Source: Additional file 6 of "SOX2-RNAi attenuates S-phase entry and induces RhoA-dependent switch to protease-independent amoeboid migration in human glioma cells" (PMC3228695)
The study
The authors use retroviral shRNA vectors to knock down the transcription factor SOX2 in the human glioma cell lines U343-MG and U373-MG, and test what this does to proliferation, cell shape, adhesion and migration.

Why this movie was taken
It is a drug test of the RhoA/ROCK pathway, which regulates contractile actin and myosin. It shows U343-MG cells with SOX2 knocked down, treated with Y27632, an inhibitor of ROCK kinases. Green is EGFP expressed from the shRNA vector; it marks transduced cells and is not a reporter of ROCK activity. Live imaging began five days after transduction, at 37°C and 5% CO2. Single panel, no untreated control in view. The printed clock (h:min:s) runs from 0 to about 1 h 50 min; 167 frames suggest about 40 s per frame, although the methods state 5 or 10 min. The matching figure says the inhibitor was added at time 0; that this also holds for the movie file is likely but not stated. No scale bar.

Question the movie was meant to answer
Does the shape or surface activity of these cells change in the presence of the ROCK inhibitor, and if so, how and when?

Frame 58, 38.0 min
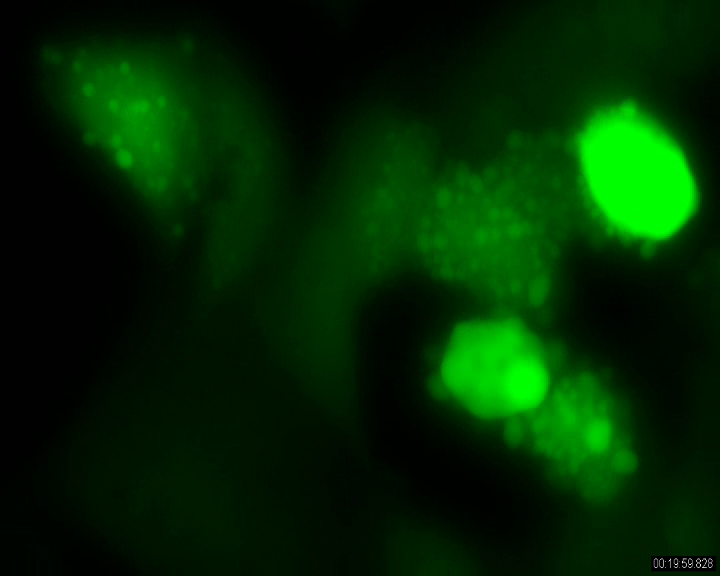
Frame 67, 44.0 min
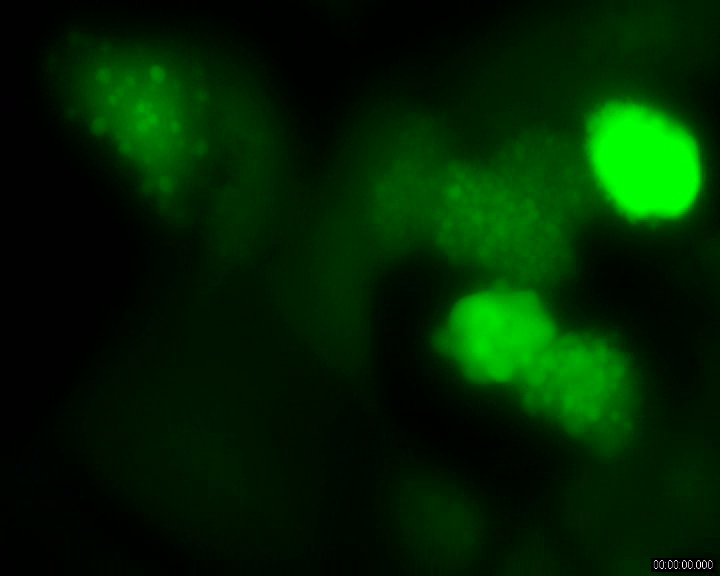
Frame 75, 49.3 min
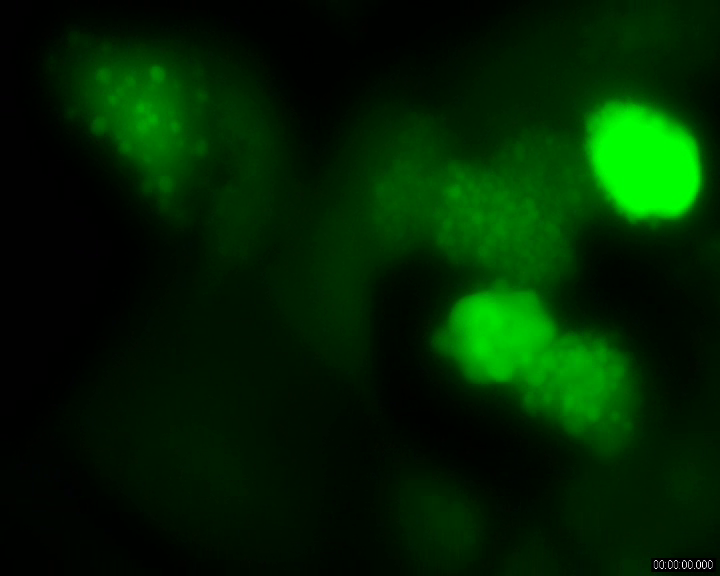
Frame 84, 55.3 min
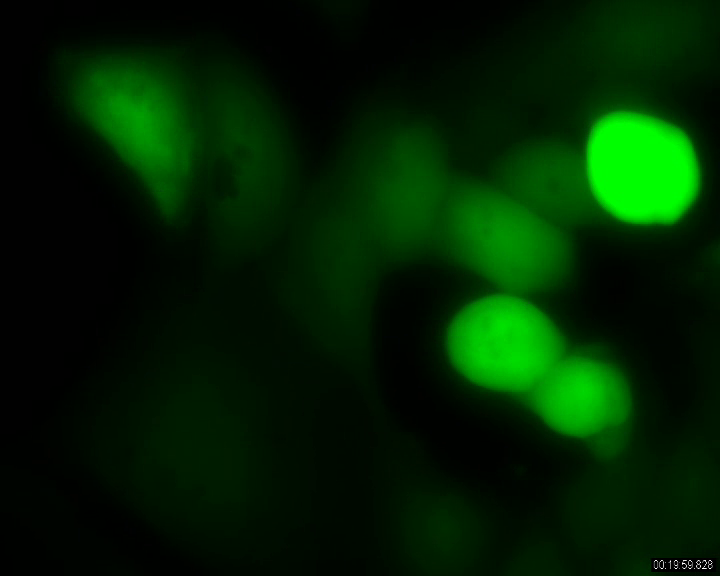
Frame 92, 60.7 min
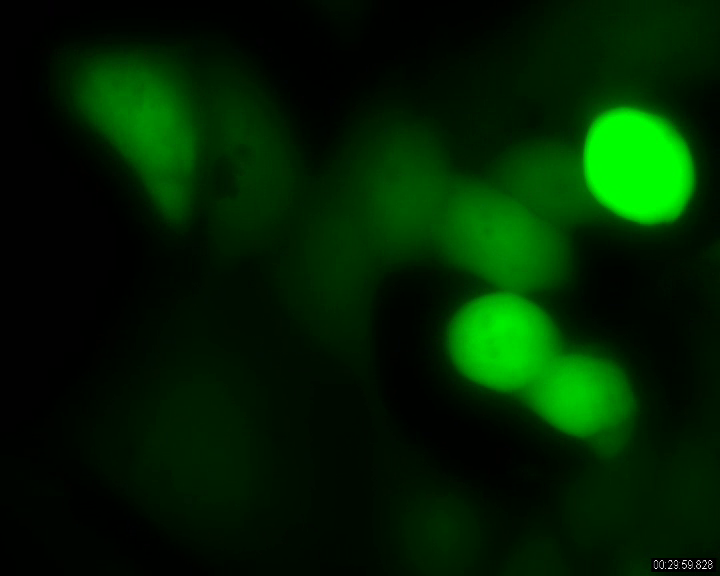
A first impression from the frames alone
Rounded and spread cells stop blebbing within about 20 min of each other and stay quiet. Frames: blebs or beads are present in every real image of the first three recordings. They are mostly gone at 10 min of the fourth clock, gone at 20 min, and absent through 110 min. Established: ROCK keeps myosin light chain phosphorylated, and bleb growth needs cortical tension. Inference: Y27632 acted near the fourth zero, and ROCK sustains blebbing in cells of very different shape. The time of drug addition is not printed, and the file contains no control or washout.

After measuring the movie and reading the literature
ROCK inhibitor stops glioma-cell blebbing, as published
In this one field, all five clearly labelled cells or cell groups lose their surface bubbles within 20 minutes of the time the paper says it added a ROCK-blocking drug and stay smooth for the rest of the movie, which is the paper's own published result.

No vehicle control, washout or second inhibitor is available, so this movie alone cannot separate the drug from its addition. What it shows is clear, and the paper already reports it.

Blebs are membrane bubbles pushed out by a contractile actin-myosin cortex. ROCK keeps myosin light chain phosphorylated, so blocking it should stop them (established knowledge). The first reader saw blebs vanish near the fourth clock zero. The file holds only 20 real images, 20 min apart before that reset and 10 min apart after it. I scored five labelled units. All 5 bleb at zero. At 10 min 3 are smooth, the upper cell of the pair keeps one bleb, and the spread top-left cell is still beaded. At 20 min 5 of 5 are smooth, and none resumes by 110 min. Strong blobs in the middle group go from 18 at zero to 6 and then 3; in the top-left cell from 14 at zero and 10 min to 6. Outline bleb area falls to 0.28-0.37 of its earlier level in the three outlines measured.

Some measurements do not help. Blob counts in the pair hardly change, texture rises in three units because of edges and masks, the brightest cell is saturated, and outlines at zero were already near their lowest earlier values. In the very first image the middle group and lower pair cell were smooth without drug.

The dish jumped 18 px just before zero and focus changed in the next 10 min. Focus could exaggerate the middle group's change. It does not explain the top-left cell, which loses its beads between 10 and 20 min with sharpness steady. A smaller earlier jump left blebbing intact, a weak control. Untreated cells can turn smooth on their own, over hours and one at a time; in S2 at most 2 of 7 regions did so together by a measure of limited sensitivity.

Figure 8b shows this same field at 0, 10 and 20 min, with the inhibitor added at time zero, and even shows the later stop of the spread cell. Figure 8c reports phosphorylated myosin light chain at 0.1 and 0.3 of untreated. The text reports abolition within minutes in both lines, with four repeats stated. The printed dose, about 0.16 uM by my arithmetic, is oddly low. Similar ROCK-dependent blebbing is known in other tumour cells.

Verdict: the observation is real; the drug is very likely the cause; ROCK specificity and tension are inferred; nothing here is new.

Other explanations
1. Handling or vehicle (addition, temperature, dish movement). FOR: 18 px jump just before 4:0; no vehicle control. AGAINST: the smaller 6/8 px displacement with clock reset between recordings 2 and 3 did not stop blebbing, but nothing is known to have been added then, so this is a weak control; quiet lasts 110 min. About 7%.
2. Focus change. FOR: focus changed between 4:0 and 4:10, exactly the middle-group step, and image 1:0, with similar edge sharpness (0.152), also shows a smooth middle group. AGAINST: at 1:0 the top-left cell and upper pair cell still bleb; the top-left cell loses its beads between 4:10 and 4:20 with sharpness steady; outlines smooth too. About 2% as sole cause; it may exaggerate the middle-group step.
3. Spontaneous bleb-to-smooth transition. FOR: seen without drug in S2, S3 and Fig. 6d, over hours. AGAINST: at most 2 of 7 regions together in S2 versus 5 of 5 units here. About 1%.
4. Off-target kinases, energy loss or dying cells. FOR: Y27632 is not perfectly selective (established); no rescue. AGAINST: EGFP and intact outlines persist to 110 min and MLC-P falls. About 2% as main cause; a contribution is not excluded.

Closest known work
PMC3228695 (opened): the source, nearest known; same field, drug, timing and conclusion. Left as new: nothing but counts and the view to 110 min already in its own movie.
PMC3522013 (passages opened): 50 uM Y27632 abolishes vincristine-induced non-apoptotic blebs in MKN45 gastric cells and lowers MLC phosphorylation. Same drug, readout and pathway; different trigger and cell type.
PMC3283740 (passages opened): 10 uM Y27632 sharply lowers the share of blebbing SW620 cells. Same dependence; scored at 19 h, no acute stop in the passages read.
PMC5425256 (passages opened): three ROCK inhibitors tested on contraction of infected HeLa cells. Different readout and trigger; inhibitors given beforehand.
PMC2561063 (passages opened): ROCK1, but not LIMK2, induces blebbing in MDA-MB231 cells. No acute stop in the passages read.

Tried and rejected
40 s sampling: rejected. Blob counting for the pair and brightest cell: insensitive; outlines and crops used instead. Otsu measures of the lower pair cell: mask changed size. Decline before 4:0: not claimed, values within or near the earlier range. Focus as sole cause: rejected for the top-left cell, not fully excluded as a contributor for the middle group. S2 halving test: no shared stop (at most 2 of 7), but it used a smaller bleb radius than the main movie and missed some smoothing visible by eye, so it supports rather than proves absence. Searches 15, 16, 19 and 20 gave no closer glioma case than the source.

